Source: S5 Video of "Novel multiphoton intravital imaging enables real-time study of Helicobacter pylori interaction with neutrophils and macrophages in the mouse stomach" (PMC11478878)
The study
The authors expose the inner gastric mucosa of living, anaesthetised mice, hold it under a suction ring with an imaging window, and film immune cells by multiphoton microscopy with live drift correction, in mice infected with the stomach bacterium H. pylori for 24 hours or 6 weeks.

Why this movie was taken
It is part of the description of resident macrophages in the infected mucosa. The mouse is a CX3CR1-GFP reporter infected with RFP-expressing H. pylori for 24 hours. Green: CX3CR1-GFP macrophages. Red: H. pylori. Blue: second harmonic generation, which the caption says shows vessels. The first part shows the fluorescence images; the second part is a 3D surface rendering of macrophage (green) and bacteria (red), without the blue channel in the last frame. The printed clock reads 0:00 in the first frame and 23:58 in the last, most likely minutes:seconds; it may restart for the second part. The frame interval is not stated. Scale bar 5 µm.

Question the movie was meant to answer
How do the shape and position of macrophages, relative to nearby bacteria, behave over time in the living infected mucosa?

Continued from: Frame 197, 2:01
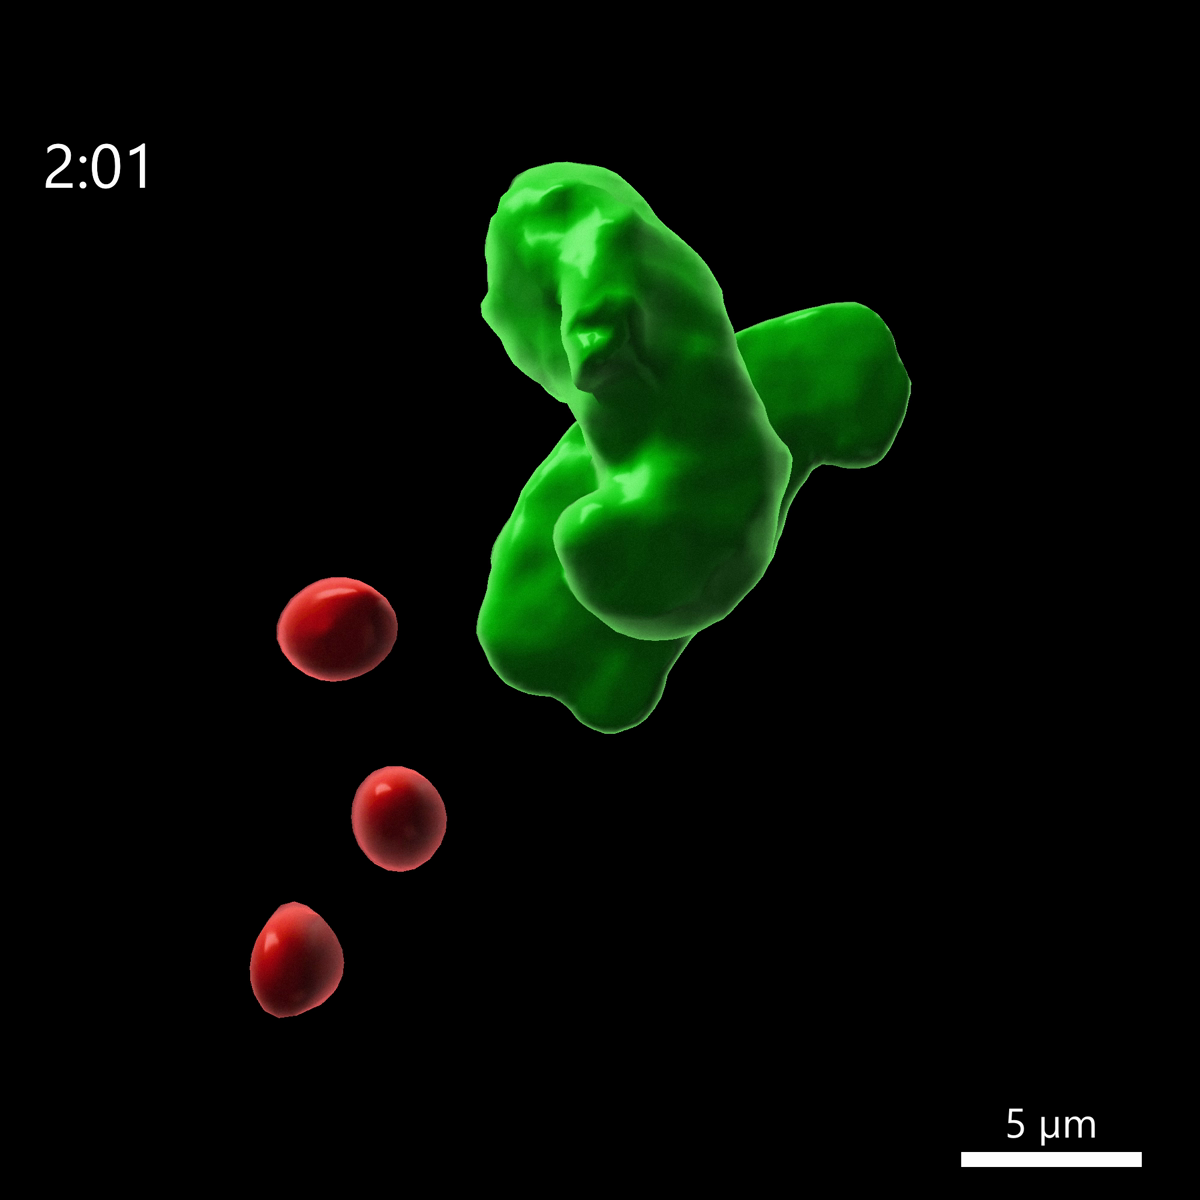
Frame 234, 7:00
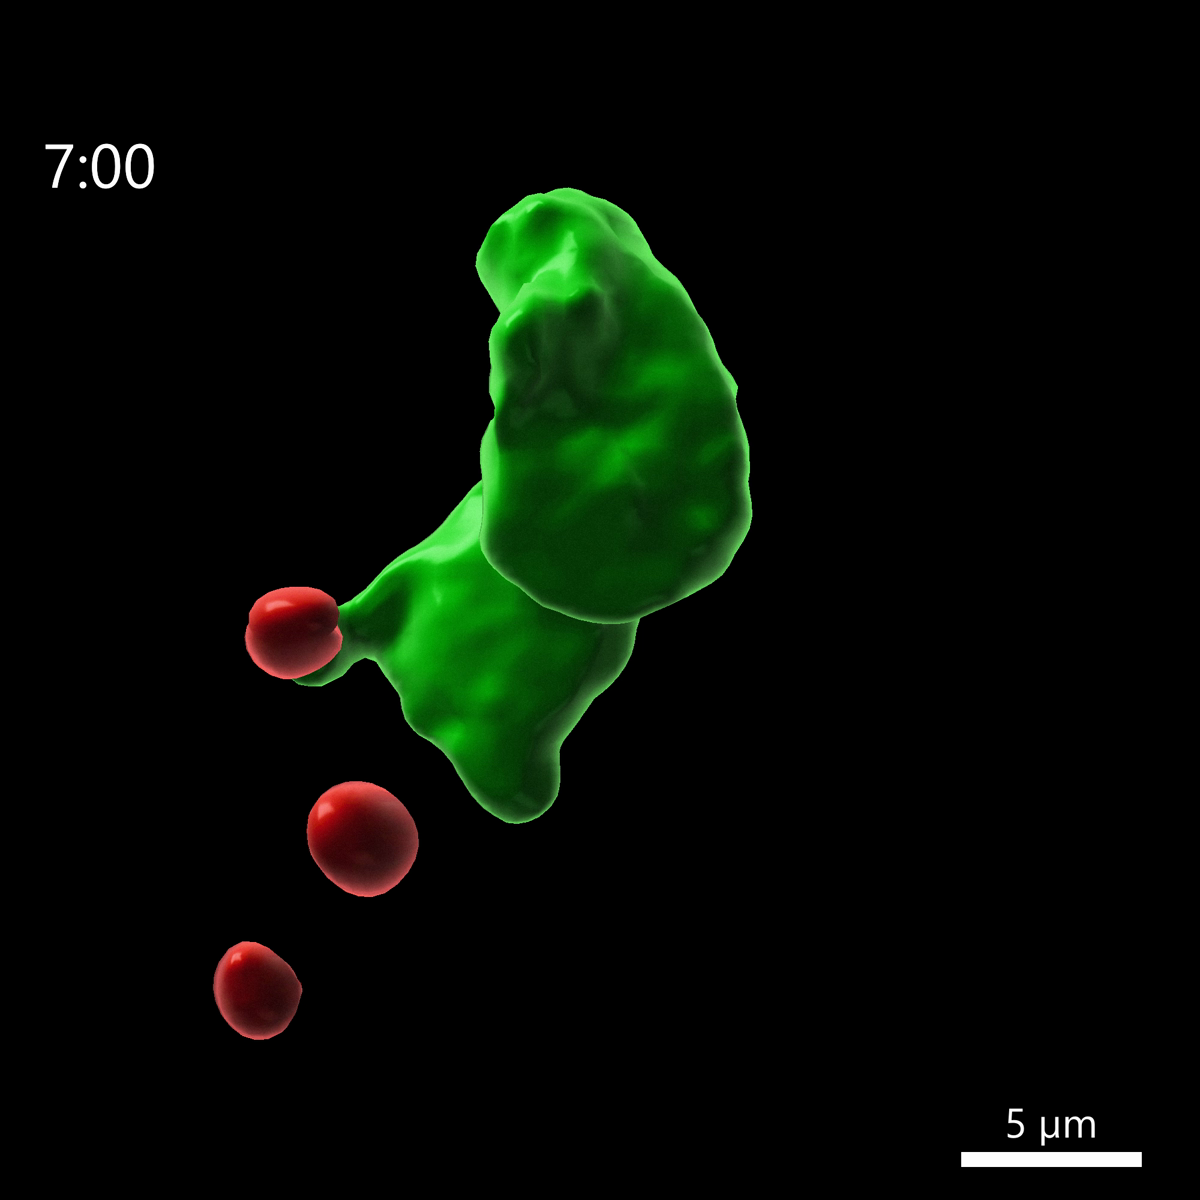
The underlying macrophage, not its overlying neighbour, is the cell sampling the flank bacterium. Its broad end touches or overlaps the bacterium at 3:38, then withdraws by 3:46, leaving a small nub about 1 µm short. By 5:23 a thin process bridges that gap, and by 7:00 its base has thickened into a cone whose tip passes beneath the bacterium. Actin-driven extension would explain this, but so would a membrane tether left after the 3:38 contact, too faint to render at 4:27 and later filled with cytoplasm. The earlier GFP spot is therefore better read as this process's tip. Most of the bacterium remains exposed, so the tip may be cradling it, but engulfment is not shown.

The same cell's far arm is out of view at 3:38, returns at 4:27, shrinks, reappears at 6:12 and is out of view at 7:00. At least at 7:00 part of it is only hidden, because the fluorescence at 6:55 shows a finger lying across the neighbour. Some shortening is real or depth-related, but the rendering alone cannot show cytoplasm shuttling between the two ends.

The neighbour's hook fills out by 2:50, returns at 4:35–4:59 and fills again by 7:00, which fits shifting depth through a cut volume better than steady contraction.

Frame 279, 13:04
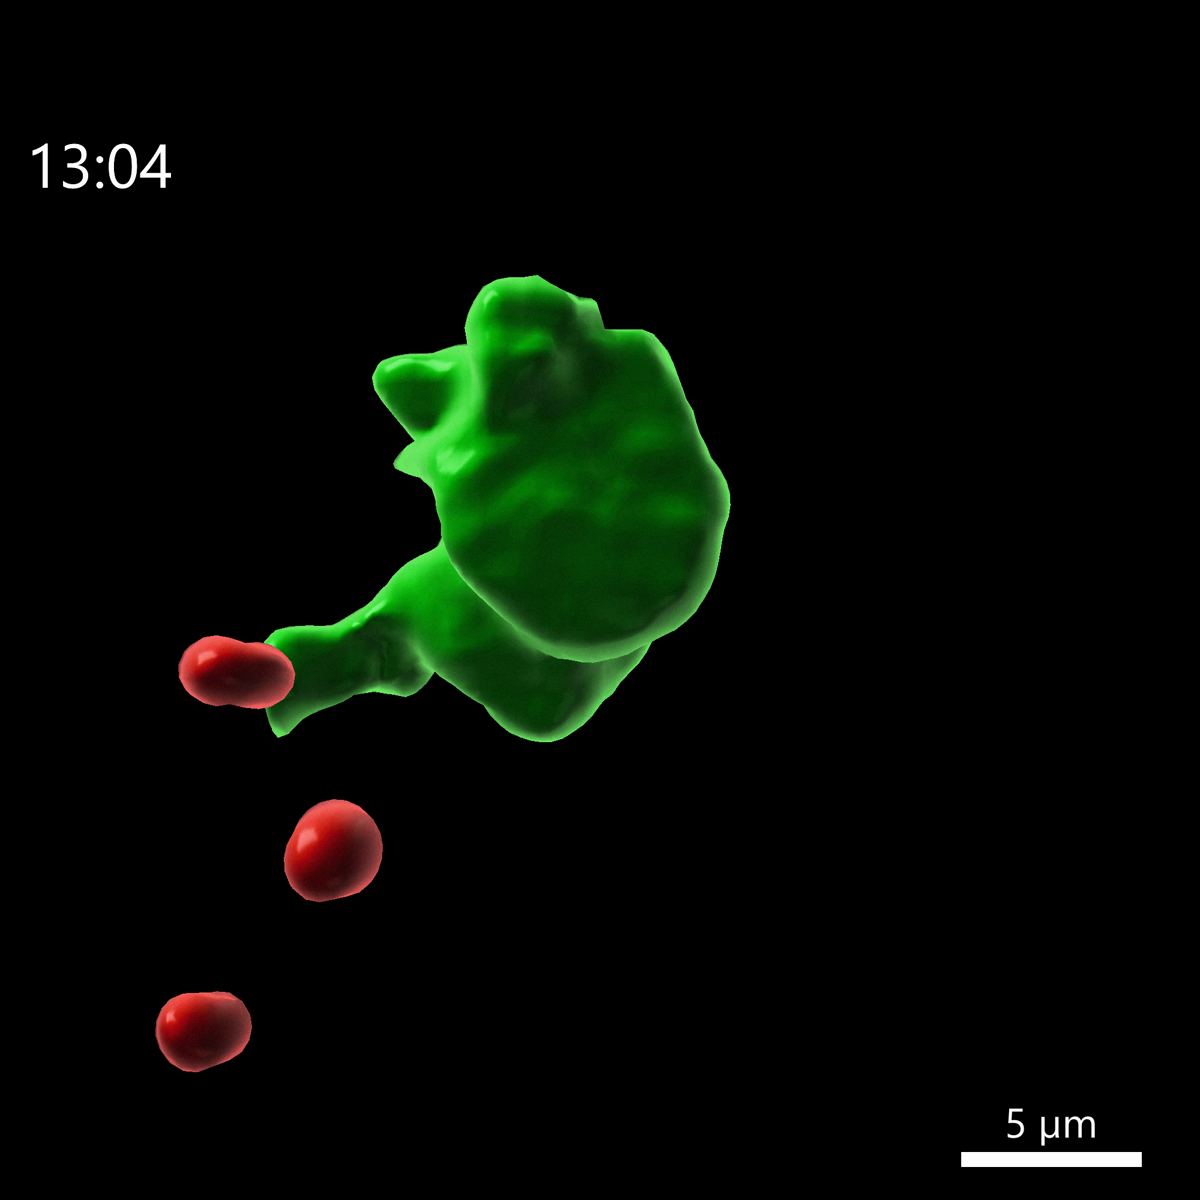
The underlying macrophage keeps its hold on the flank bacterium almost throughout, lengthening its process without engulfing it. Its tip meets or overlaps the bacterium sometimes through a broad end (7:57), sometimes through thin, split strands (11:59). Only at 10:38 does the rendered cell end short, by about 1.4 µm, and fluorescence then still shows GFP beside the bacterium, so the thin contact probably fell below threshold. By 13:04 the process is a 4 µm arm with a flared end about 3 µm wide. The bacteria have shifted 1–2 µm away from the cell, so an adherent tip was probably towed while the cytoskeleton held or extended the arm. The flare could be an early cup, but the bacterium remains exposed. Its two-lobed outline suggests paired bacteria, perhaps including the small RFP body noted at 13:43, or one changing orientation.

The neighbour shows an 8 µm side arm at 7:57 that is gone in the next volume (8:13). A shorter arm returns at 12:15–12:39, leaving two short points by 13:04. It could be extending and retracting arms to survey, but depth or thresholding could explain such abrupt changes. The other bacteria remain untouched.

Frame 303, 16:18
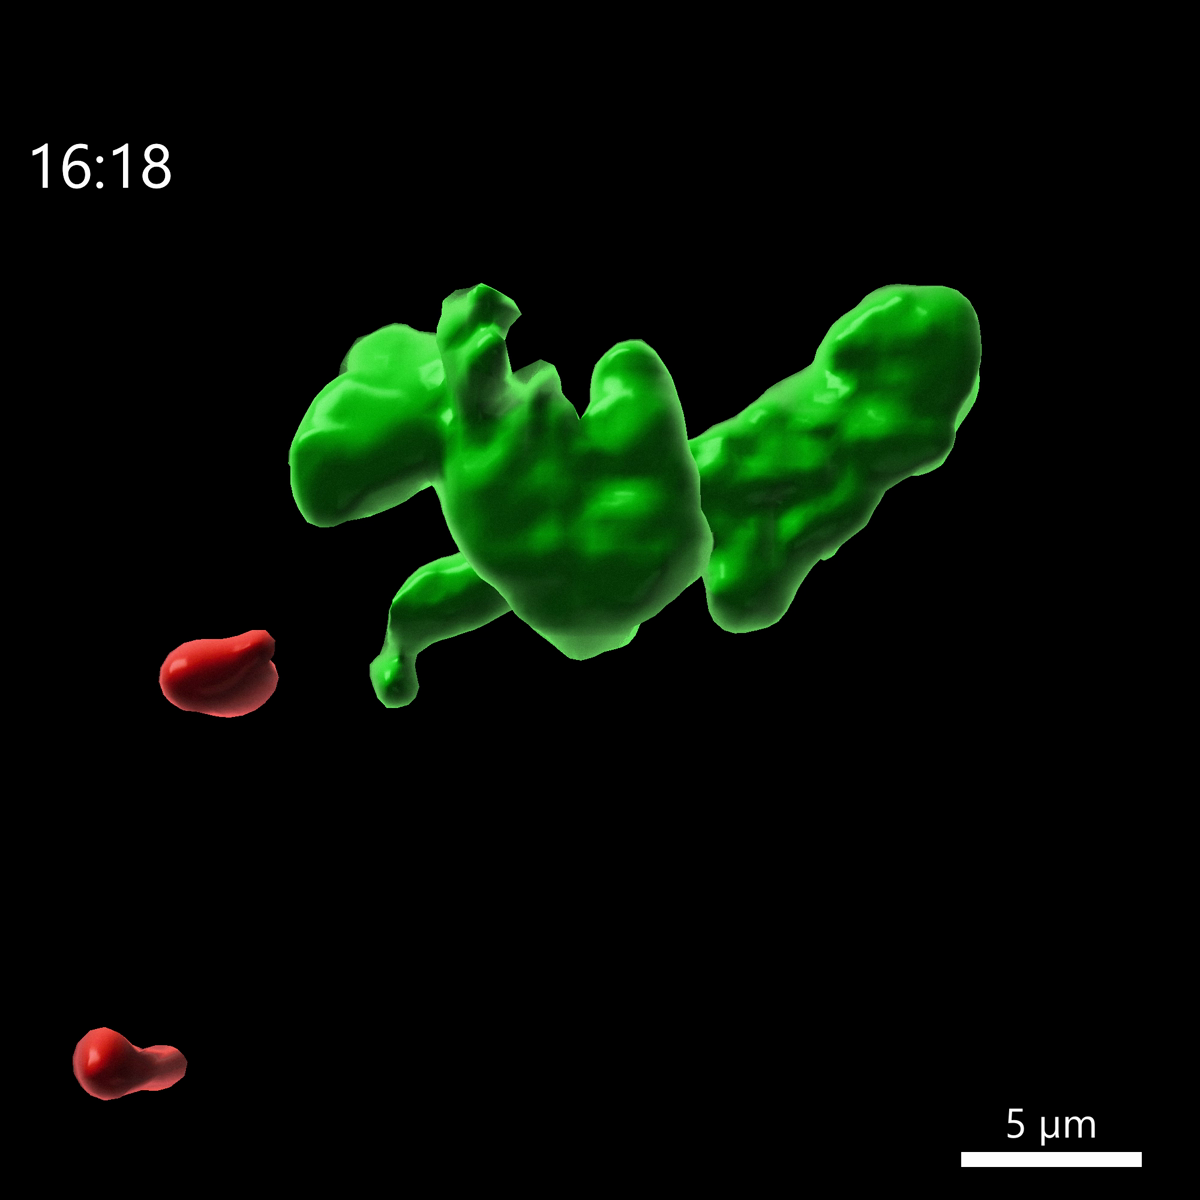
The underlying macrophage releases the flank bacterium uneaten and shifts its bulk the other way, so the flared tip at 13:04 did not go on to engulf it. Its process thins while still touching at 14:08, ends as a frayed tip just short by 14:41, and is a stub by 15:13. Over the same period its far arm re-emerges and lengthens to about 8 µm. The fluorescence shows the same gap opening, so this withdrawal is not just a thresholding effect. Adhesion probably failed as actin at the tip disassembled, with cytoplasm flowing into the arm; the bacteria shift too little to explain the withdrawal. By 16:18 the process reaches out again, hooked and knobbed, but stops about 2.5 µm short, which looks like renewed probing.

The neighbour narrows into a curved body, then shows several blunt projections and a side arm at 16:18. It could be surveying, although the brief hole at 15:45 suggests thresholding contributes.

At 14:08 all three bacteria gain side lobes together, so tissue motion during scanning contributes there. The small companion beside the flank bacterium, however, also appears in many volumes when the other two are single, so a pair or small cluster remains likely. Bacteria vanishing for single moments are probably dropouts, not uptake.

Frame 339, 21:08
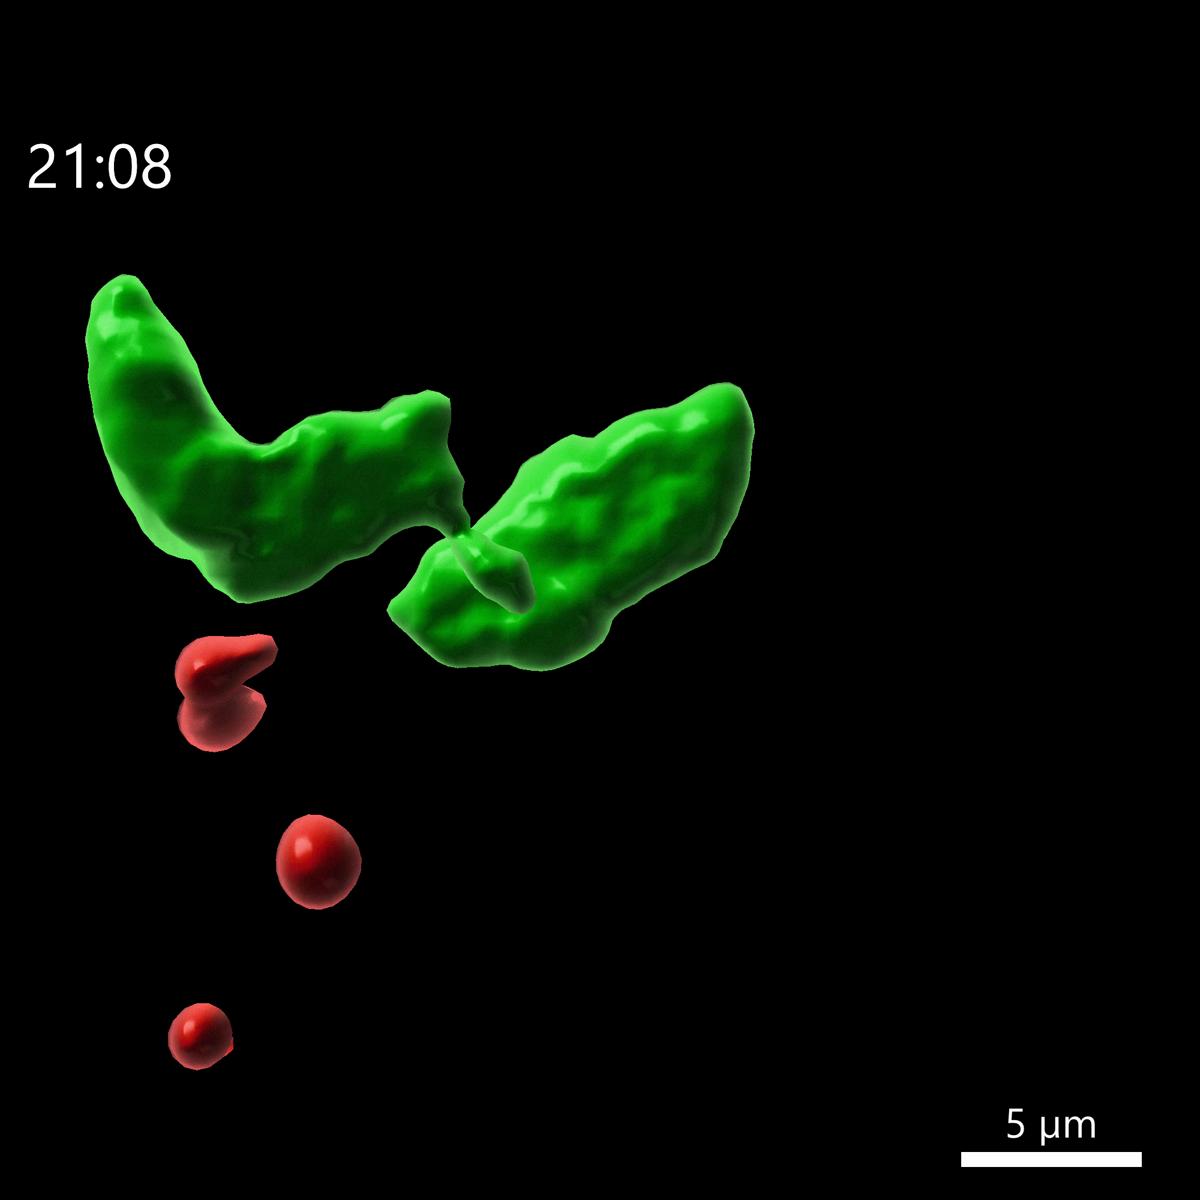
The two macrophages briefly part and rearrange around the flank bacterium without engulfing it. The underlying cell's process first reaches further, touching the bacterium with a leaf-shaped tip at 17:06, then is gone by 17:54, another short contact rather than commitment to uptake. A gap between the bodies opens at 18:19, closes, and is broad and clean at 19:31, the best support yet for two cells. The neighbour has meanwhile stretched to about 17 µm, its far end reaching some 8 µm outward; it contracts at 20:20 and re-extends into an L by 21:08, passing within about 1 µm of the bacterium. It therefore corresponds to the earlier L-shaped cell, and a thin strand from it now lies across the oval cell, perhaps an intercellular contact.

The oval underlying cell shifts about 9 µm toward the bacteria in the 97 s after 19:31. They barely move, so tissue drift in the plane cannot explain this. Intestinal CX3CR1-positive lamina propria macrophages are described as sessile (PMC7067862), so such a fast shift would be unusual. Actomyosin-driven repositioning is plausible, but the abruptness suggests changing depth contributes. Single-moment bacterial losses still look like dropouts.

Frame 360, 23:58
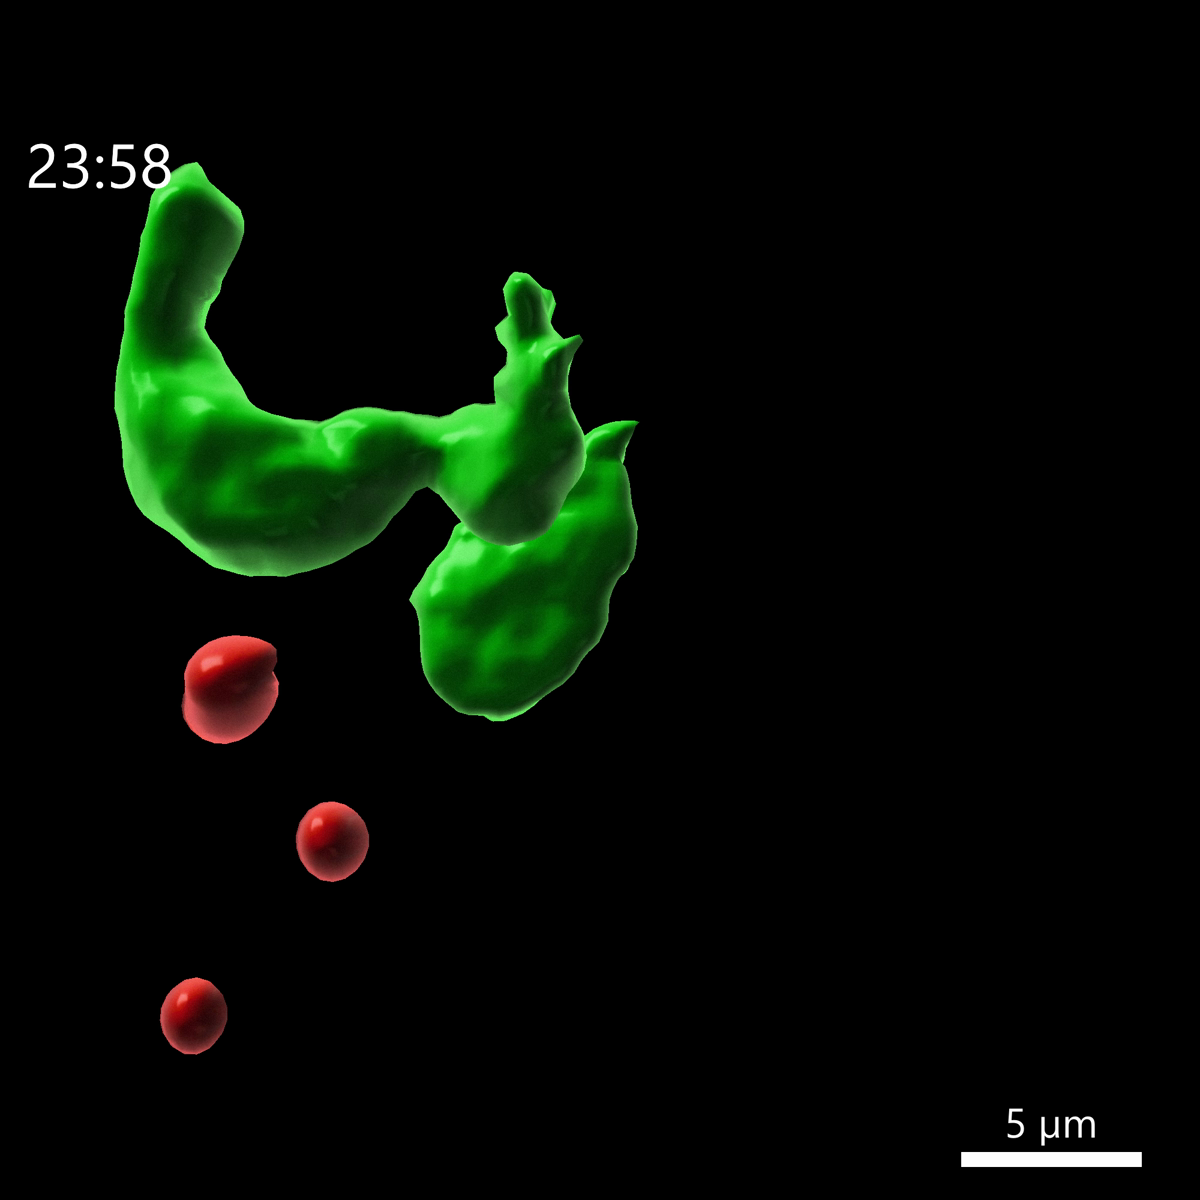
The two macrophages finish close together, the neighbour laying a broad arm over the oval cell, and neither visibly engulfs the flank bacterium. The strand between them is lost by 21:41, reappears with a knobbed tip at 23:01 and is a thick arm with an upright finger by 23:34. This could be actin-driven probing of the other cell. However, the oval cell shrinks and looks perforated at 23:34, when GFP and second harmonic signals both dip, and is solid again at 23:58. Segmentation of a dimmer volume may therefore be assigning part of it to the neighbour. The neighbour's far arm also gains about 3 µm by 23:58. This last volume is not shown in the fluorescence, so that extension cannot be checked there.

The flank bacterium lies about 1.5 µm from the neighbour and 4 µm from the oval cell, which points only a short nub toward it at 21:41. Because fluorescence showed a thin process at 21:58 and a GFP spot at 23:34, thresholding probably removes thin contacts here, so the bare rendered gap does not mean release. All three bacteria remain outside: surveillance is supported, uptake is not.

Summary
CX3CR1-GFP marks probably two touching resident macrophages in the gastric mucosa, beside RFP-bright bodies taken to be *H. pylori*. They are sampled about every 24 s and change shape at almost every step, probably through actin-driven protrusion and actomyosin contraction. At 0:00 the underlying cell's tapered end touches one bacterium; contact is lost by the next view. Its broad end meets the flank bacterium at about 3:20–3:38 and withdraws, but a thin process bridges the gap by 5:20. Fluorescence shows GFP at that bacterium in every view until about 14:15, and the rendering a 4 µm arm at 13:04. The process then stops 2–4 µm short, comes back to about 0.5 µm at 17:11, is gone from 18:22 and reaches the bacterium again from 21:10. From 19:31 to 23:34 the neighbour parts from the oval cell, stretches, shortens and re-extends into an L, while the oval cell shifts about 9 µm toward the bacteria. The bacteria shift together by about 5 µm, so tissue movement contributes. Depth changes and thresholding exaggerate some shape changes and hide thin contacts. I saw no bacterium visibly engulfed.

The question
The movie answers this partly. The macrophages stay near the bacteria without net migration until about 13:00, then repeatedly rearrange, with one fast shift after 19:31. The contact is best shown at 5:44, where GFP overlaps the flank bacterium, by the GFP process at 6:07–12:39, and by the rendered processes at 7:00 and 13:04. The parted cells at 19:31 and 21:10–22:46 best show rearrangement. Bacteria remaining outside at 23:34–23:58 support surface sampling over completed uptake. The movie does not establish chemotaxis, the true speed of shape change or the fate of the RFP signal at the dim lobe, which the rendering leaves out. With one site and no uninfected comparison, it cannot show that bacteria caused the behaviour.

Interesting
1. One macrophage repeatedly contacts, leaves and re-contacts the flank bacterium, while the two farther bacteria stay untouched after the first view. This could mean receptor-guided sampling or resistance to phagocytosis, but proximity may suffice. The contact is fairly certain, its selectivity weak. Imaging finer depth steps with membrane and actin reporters, alongside inert beads or bacterial mutants, would test this.

2. The three RFP bodies keep almost the same spacing (about 6 µm) for 24 minutes, unlike freely swimming *H. pylori*. They could be bacteria trapped in matrix, clustered, coccoid or dead, or autofluorescent debris; in human biopsies *H. pylori* is very rarely seen in the lamina propria (PMC11865006). I am confident of the immobility, not its cause. Unlabelled-strain controls, spectral imaging, viability reporters and bacterial FISH would distinguish these.

3. The macrophages part, and a strand then crosses from one to the other (21:08–23:34), possibly exchanging signals or just crowding past. In the intestine, CX3CR1-positive macrophages do contact each other but are described as sessile (PMC7067862), so the 9 µm shift is either unusual or partly a change in depth. Two cells are likely; direct contact is uncertain because segmentation may merge them. Mosaic multicolour labelling and correlative electron microscopy would show whether their membranes meet.

